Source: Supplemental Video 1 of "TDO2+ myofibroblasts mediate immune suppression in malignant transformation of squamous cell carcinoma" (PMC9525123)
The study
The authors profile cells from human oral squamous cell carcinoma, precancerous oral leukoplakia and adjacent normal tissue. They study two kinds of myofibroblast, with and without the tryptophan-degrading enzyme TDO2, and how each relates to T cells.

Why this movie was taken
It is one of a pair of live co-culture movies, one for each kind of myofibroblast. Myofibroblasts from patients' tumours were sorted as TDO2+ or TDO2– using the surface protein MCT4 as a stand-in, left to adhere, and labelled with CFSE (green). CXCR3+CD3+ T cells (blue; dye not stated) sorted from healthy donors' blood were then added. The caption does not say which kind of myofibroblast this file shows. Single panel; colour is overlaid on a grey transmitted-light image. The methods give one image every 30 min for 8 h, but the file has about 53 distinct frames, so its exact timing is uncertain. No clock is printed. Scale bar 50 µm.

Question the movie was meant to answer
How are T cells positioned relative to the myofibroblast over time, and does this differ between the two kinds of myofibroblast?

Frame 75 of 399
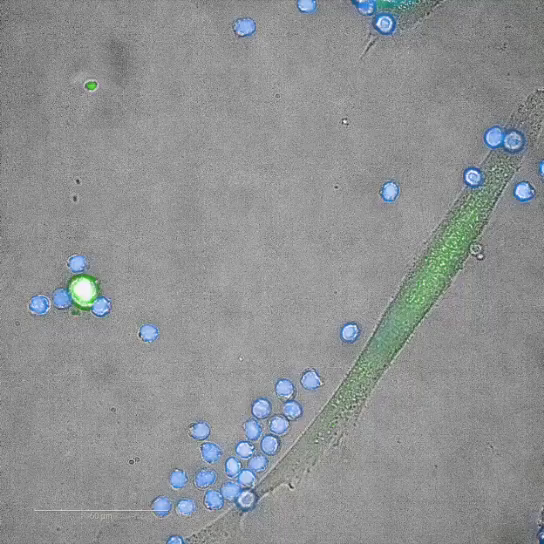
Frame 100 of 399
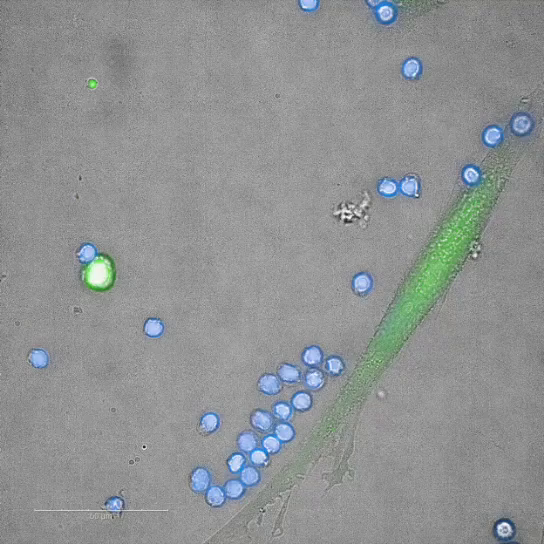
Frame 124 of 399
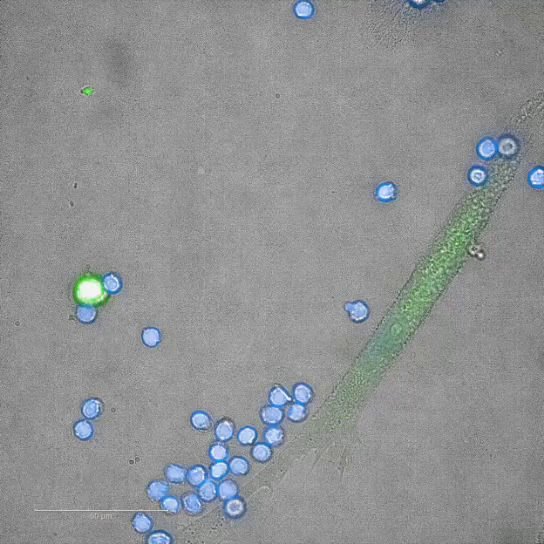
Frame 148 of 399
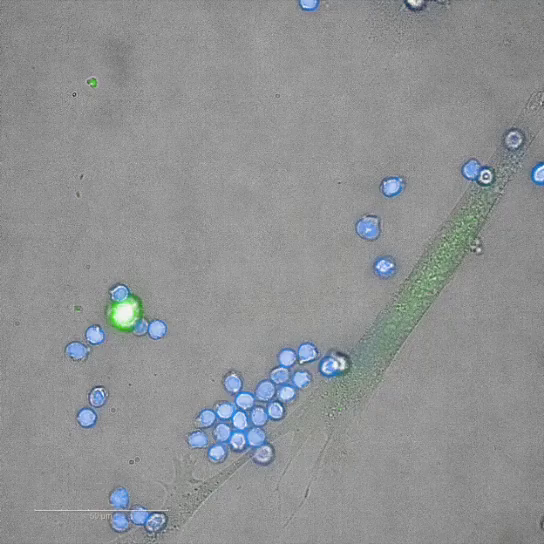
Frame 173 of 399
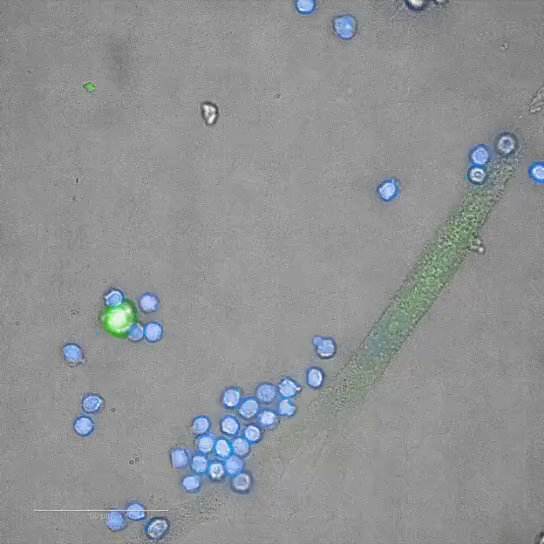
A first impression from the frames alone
T cells attached to the myofibroblast lose their dye over hours while most nearby free T cells keep it. Seen in the frames: three T cells at the ruffled end are labelled at frames 75-100, fade one after another from frame 124, and hold almost no dye by frames 246-295. They keep round, refractile outlines and stay attached as that end retracts. Most band T cells remain well labelled over the same period, so uniform bleaching does not explain it. A lone T cell and one on the small round CFSE-labelled cell also fade, so contact with the spread myofibroblast is not required. Inference: T cells that adhere may become leaky or die, or T cells already dying may stick. The order matters, because an adhering, dye-free T cell would be missed by counts of labelled cells and durable contact would be underestimated.

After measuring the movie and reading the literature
Most T cells stuck to myofibroblasts lose dye
In two films, six of the eight T cells that could be followed for at least two hours while attached to a tumour myofibroblast lost most of their blue dye, while three unmoving T cells nearby kept theirs; whether the faded cells died, and whether the myofibroblast caused it, is untested.

Cause and death are untested: the films have no viability marker and no T-cell-only control. What can be seen is dye loss.

The file holds 17 images at 30 min, or 8 h, and Fig 5H identifies it as the TDO2+ myofibroblast. The first reader's three T cells at the ruffled end arrive labelled, although one is dimmer, and fall to near background while still riding the retracting cell. Wide apertures fall as well, so defocus does not explain these three. A tail cell loses more than half its signal, and both T cells that attach in the TDO2- movie lose most of theirs. That makes six of eight attached tracks followed for at least 2 h.

The other two, sitting high on the middle of the TDO2+ cell, look pale but hold a steady integrated signal for about 2 h. For them the paleness is mostly focus. Attachment therefore does not always bring dye loss within that time, and pale colour alone is not proof of it.

Three static T cells elsewhere in the same field keep 78-87% over 3.5-5 h, which argues against bleaching in the main movie. Movie 2 has no such control. In three late images, 15 of 18 near-body observations are faded after removing the two defocused cells, against 10 of 104 further away. These repeat the same cells, and without the three tip cells the near count is only 7 of 10. Beyond the near zone a link with distance is clear only in the last image.

The reading that adhering cells leak or die is partly supported. All six were labelled when first tracked, so already permeable cells did not simply stick. Cells already committed to die may have, and dead cells may stay while live ones leave. A lone T cell and one on a round CFSE-labelled cell also fade, so the spread myofibroblast is not required. A blue patch in the myofibroblast body in both movies fits a transferable dye, but comes before the attached cells fade.

The paper does not mention the fading, though pale cells are visible in Fig 5H; the supplement is silent. Tumour fibroblasts are already known to reduce T-cell viability. What is left is per-cell timing and a caution: counting blue cells can miss attached ones. An impermeant DNA dye, an early-apoptosis reporter and T cells alone, with focus stacks, would decide it.

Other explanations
1. Selection, or committed cells sticking: early-dying T cells attach, or dead cells stay while live ones are exchanged. For: L1 and N1 fade elsewhere; free cells turn over; C arrived dimmer. Against: all six were labelled when first tracked, so they were not yet permeable; early apoptosis was not tested. 0.5 (overlaps the best explanation; it concerns cause, not dye loss).
2. Dye export or transfer from live attached cells. For: cells stay round; blue appears in the myofibroblast body. Against: timing of that blue; L1 fades with no partner. 0.25.
3. Focus. For: explains E and F, which look pale but hold signal, and part of late P and Q. Against: A and C vanish in the wide aperture; B, L1 and N1 stay in reasonable focus. 0.1 as the main cause for A-C; larger for mid-body cells and for the late fall in movie 2.
4. Bleaching. Against: L2, N2 and N3 keep dye in the main movie. Not testable in movie 2. 0.05.
5. Wrong identities at 30 min sampling. A-C and P-Q keep their order; late positions of A-C and of E are uncertain. 0.05.

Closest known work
Nearest opened: PMC5838096. Cancer-associated fibroblasts lower CD8+ T-cell viability through FASL and PD-L2; micrographs show intact, actin-surrounded and fragmented T cells with fibroblasts. Same: T-cell loss in co-culture with tumour fibroblasts. Differs: mouse, antigen-dependent. Left as new: per-cell timing of dye loss in attached human T cells, with static neighbours as an internal control (6 of 8 attached tracks), death unproven.
PMC8866565 (opened): pulmonary fibrosis fibroblast supernatant induces death of healthy-donor T cells by 3 h. Same: hours, human T cells. Differs: soluble factors, flow cytometry.
PMC3599614 (opened): one Hoechst application served 6 h of neuron imaging; relevant only if the dye is Hoechst.
PMC5712531 (abstract only): fibroblasts clear apoptotic cells; supports the sticking rival.
PMC12955909 (abstract only): TDO2+ myofibroblasts and immune exclusion in lung cancer.

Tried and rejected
My first count treated every pale cell near the body as faded; re-measuring E and F with an integrated aperture showed that theirs is mainly focus, and the count was cut from 19/23 to 15/18. A smooth gradient with distance was dropped: outside the near zone it is clear only at f396. A TDO2 difference in fading was looked for and is not supported (one cell per condition). Automatic cell detection picked up myofibroblast texture; mean blue over the body was contaminated. Bleaching and focus were tested and rejected as main causes for A-C. Searches found no direct report.

